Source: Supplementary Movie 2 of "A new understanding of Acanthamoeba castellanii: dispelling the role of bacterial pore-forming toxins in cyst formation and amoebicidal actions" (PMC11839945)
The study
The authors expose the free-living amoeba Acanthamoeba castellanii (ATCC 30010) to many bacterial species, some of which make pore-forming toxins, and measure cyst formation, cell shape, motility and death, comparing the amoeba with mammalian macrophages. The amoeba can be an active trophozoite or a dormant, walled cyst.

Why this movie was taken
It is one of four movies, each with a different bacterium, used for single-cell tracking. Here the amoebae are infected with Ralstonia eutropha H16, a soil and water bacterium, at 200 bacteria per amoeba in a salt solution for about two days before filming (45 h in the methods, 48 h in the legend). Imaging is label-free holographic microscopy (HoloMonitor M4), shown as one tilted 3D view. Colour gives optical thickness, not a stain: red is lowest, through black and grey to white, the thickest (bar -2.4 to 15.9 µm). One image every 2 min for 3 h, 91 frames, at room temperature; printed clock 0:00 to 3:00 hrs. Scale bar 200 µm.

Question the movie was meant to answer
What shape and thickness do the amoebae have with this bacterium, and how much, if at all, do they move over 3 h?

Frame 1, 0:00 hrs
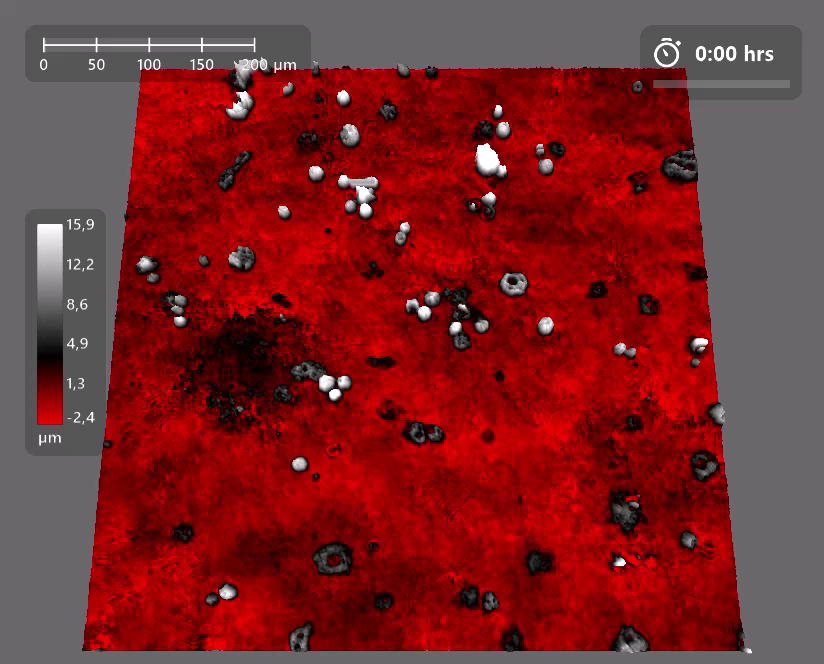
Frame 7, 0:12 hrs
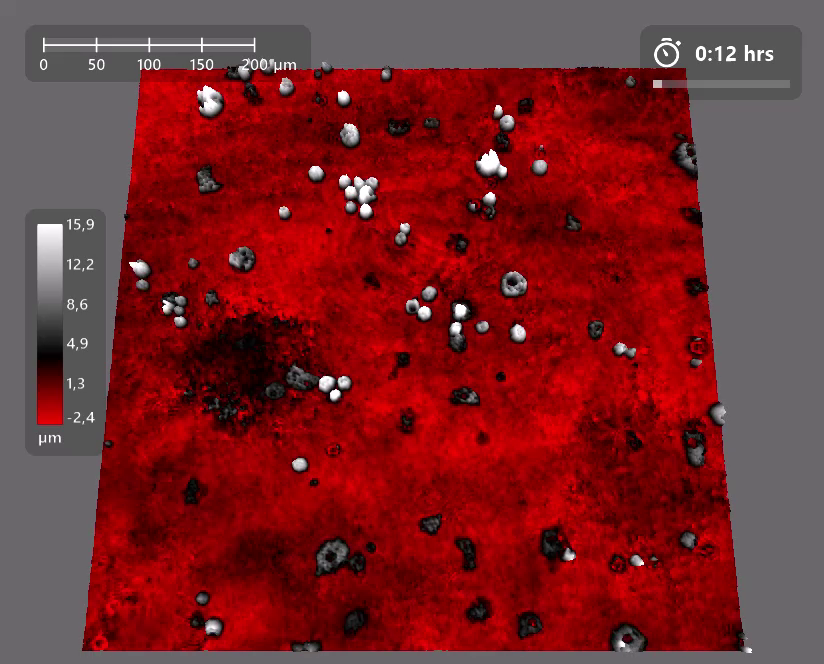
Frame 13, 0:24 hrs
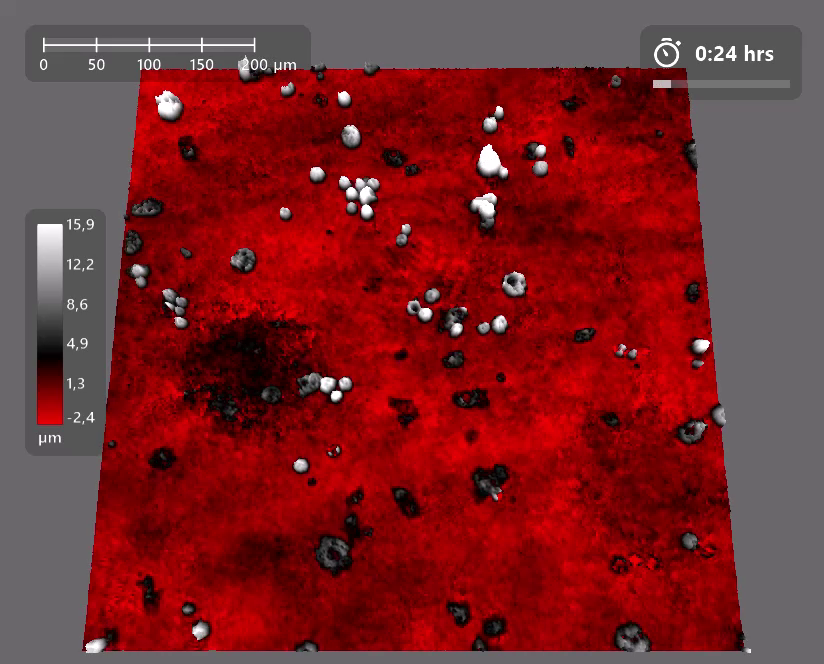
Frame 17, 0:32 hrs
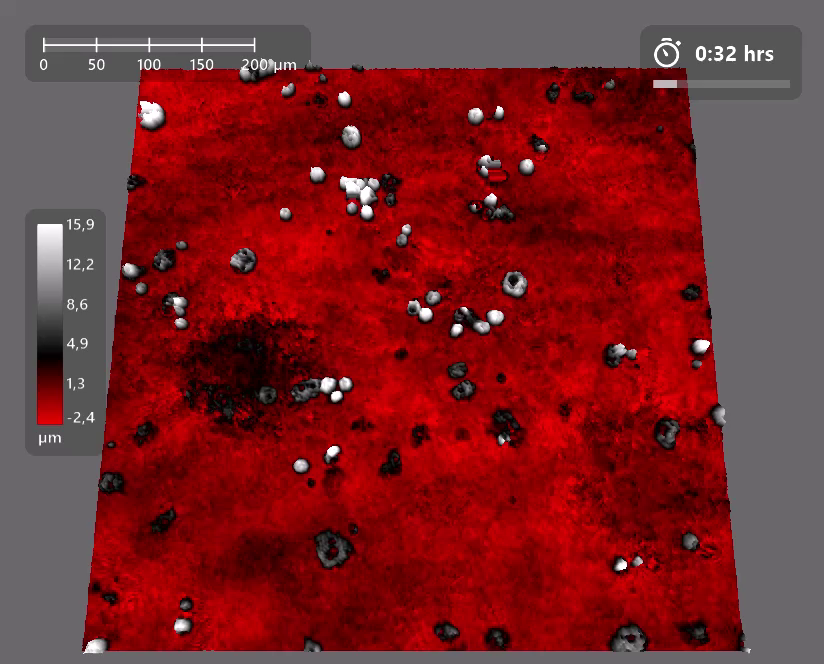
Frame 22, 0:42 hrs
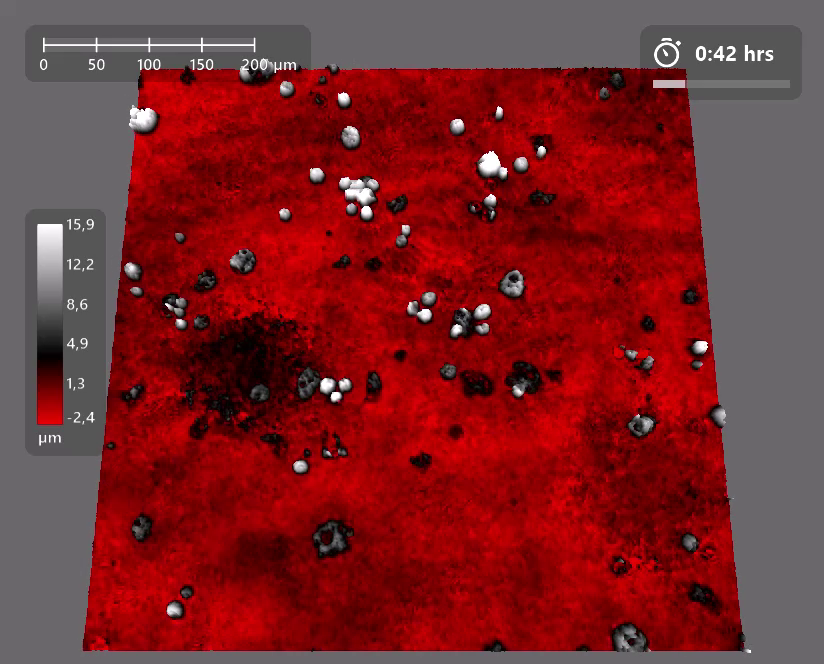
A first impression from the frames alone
Slow bodies move the same way, and the taller ones move faster, as near-surface flow would predict. Seen: thick round cells travel at about 2-2.5 µm/min, while a small low round body in mid-field moves broadly the same way at roughly 0.7-0.8 µm/min for two hours (my estimate from the contact sheet). Flat trophozoites crawl in all directions. Established: in shear flow close to a wall, bodies that project farther into the fluid are carried faster. Inference: the roughly threefold ratio in speed resembles the difference in height, which favours weak drift of loosely attached cysts or shells over active creeping. Against this, many similar round cells do not move, and the low disc nearly stops in the last hour while the thick traveller continues. Local adhesion would have to explain both. This matters because drifting cysts could be scored as motile in single-cell tracking.

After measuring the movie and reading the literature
Loose round amoebae drift one way, likely passively
In four films, each with a different bacterium, 37 of the 40 round amoeba bodies seen to shift by more than 20 µm moved towards the left of the picture, against 33 of 60 irregular crawling tracks, so some apparent "motility" is probably passive drift of loose bodies, though no fixed cells or beads were filmed to prove it.

The tests that would settle the cause, beads, fixed cells and a rotated plate, were not filmed. What follows separates what is seen from what is inferred.

Irregular trophozoites crawl in many directions. Among the round bodies many stay fixed for three hours, but those that move nearly all go towards image-left. The first reader's two examples hold up: the tall traveller covers 311 µm at 1.8 µm/min, and the low disc goes at 0.72 and 0.81 µm/min for two hours, then nearly stops at 0.18.

The behaviour is wider than two bodies. After stitching broken tracks, 10 of 11 displaced round bodies in this movie head left (Rbar 0.80, p 9e-4); irregular movers here have no heading (p 0.51). The whole frame shifts by less than 5 µm, so stage position is not the cause.

The strongest test is the paper's other movies. They hold different bacteria, yet round movers go left in each: 7/7, 13/14 and 7/8, 37 of 40 in all. Mean headings spread over about 60 degrees. An effect of Ralstonia or a local cue would not do that; something acting on the plate or instrument would. One measurement goes against this: with a first classifier, irregular cells also lean left in the three other movies (p 0.004-0.023). With a stricter cut, 33 of 60 irregular tracks go left over the four movies.

Surface texture changes faster in movers than in anchored round bodies (0.41 against 0.80), as rolling would give, but 4 of 14 moving tracks keep their texture. One thick cell sits among neighbours for about two hours, then leaves leftward, like a bond letting go.

That taller bodies move faster is only partly right. Among leftward movers there is a modest trend (rho 0.42, p 0.01), lost with other cut-offs (p 0.06, 0.14). Over all round tracks there is none, or the reverse. Adhesion seems to decide who moves. A size trend would also arise from rolling down a tilted plate, so it does not prove near-surface flow. Simultaneous movers do not speed up together, a weak test.

The paper tracks centroids and reports lower motility with Ralstonia. Its origin plots do not separate round from crawling cells and show no obvious shared heading by eye, so how much drift entered its numbers is unknown. Drift of loose cells is a familiar nuisance; the nearest opened paper calls cysts immobile. What is added is a measured direction, repeated in four movies. I class it as an assay artefact, useful for quality control.

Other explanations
1) Active creeping of rounded amoebae with a shared taxis (light, heat, oxygen), about 15%: a plate-wide gradient also gives one heading, and texture change could be internal activity. For it: under the first classifier irregular movers also lean leftward in the three other movies (Rbar 0.28-0.39, p 0.004-0.023). Against it: no such lean in the main movie (p 0.51), 33 of 60 irregular tracks leftward with the stricter cut, no visible protrusion, and the small low disc goes the same way. 2) Stage, frame or registration drift, <2%: whole-frame shift below 5 µm. 3) Towing by attached trophozoites, <3% for the long tracks: travellers move alone. 4) Chance alignment, <1%: 37 of 40 leftward. 5) Height sets speed, as the title says: a modest trend among movers that fails with other cut-offs, and none over all round bodies. 6) A gusty common flow: not supported; speeds of simultaneous movers do not vary together (main, 16 pairs, mean r 0.00, null -0.01). A steady force would also show none.

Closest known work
Nearest opened: PMC12626805 (opened, passages), Acanthamoeba trophozoite tracking in wells; it calls cysts immobile and, in the passages returned, describes no drift. Left as new: a count and heading of round bodies that do move, in four movies. PMC11839945 (source, opened): same movies; shared heading not reported in the parts read. PMC9965617 (opened, passages): TrackMate tracking of Acanthamoeba in flow cells; exclusion is by track completeness, not passive motion. Abstract only: PMC11355451 (correction of stage offset in multi-sample time-lapse; whole-frame drift, not loose cells over a fixed floor); PMC5762343 (names imaging drift of non-adhered tumour cells as a problem and tethers them; same general nuisance, other cells); PMC7691445 (adhesion of Acanthamoeba cysts and trophozoites to plastic); PMC6988830 (Acanthamoeba kinetic tracking software).

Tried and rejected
Whole-frame registration: -3.85, -3.05 µm by the last frame, far too small. Common-mode speed fluctuation: no signal, few pairs (no usable pairs in other1). Height-speed relation over all round tracks: absent or negative. Unstitched tracks counted the main traveller four times; statistics were repeated after stitching under five selections; the leftward majority held in all, but with the 40 µm cut-off three single movies are weak (p 0.03, 0.06, 0.10). Irregular movers: leftward bias in the three other movies under the first classifier, 33 of 60 leftward overall under the base cut, 59 of 95 under the strict one; misclassified round bodies may contribute, untested. Anchored-body control was selected by small displacement and had none in other1; in other3 the three bodies shift 2.8 µm leftward. Early detector runs printed nothing and were replaced.

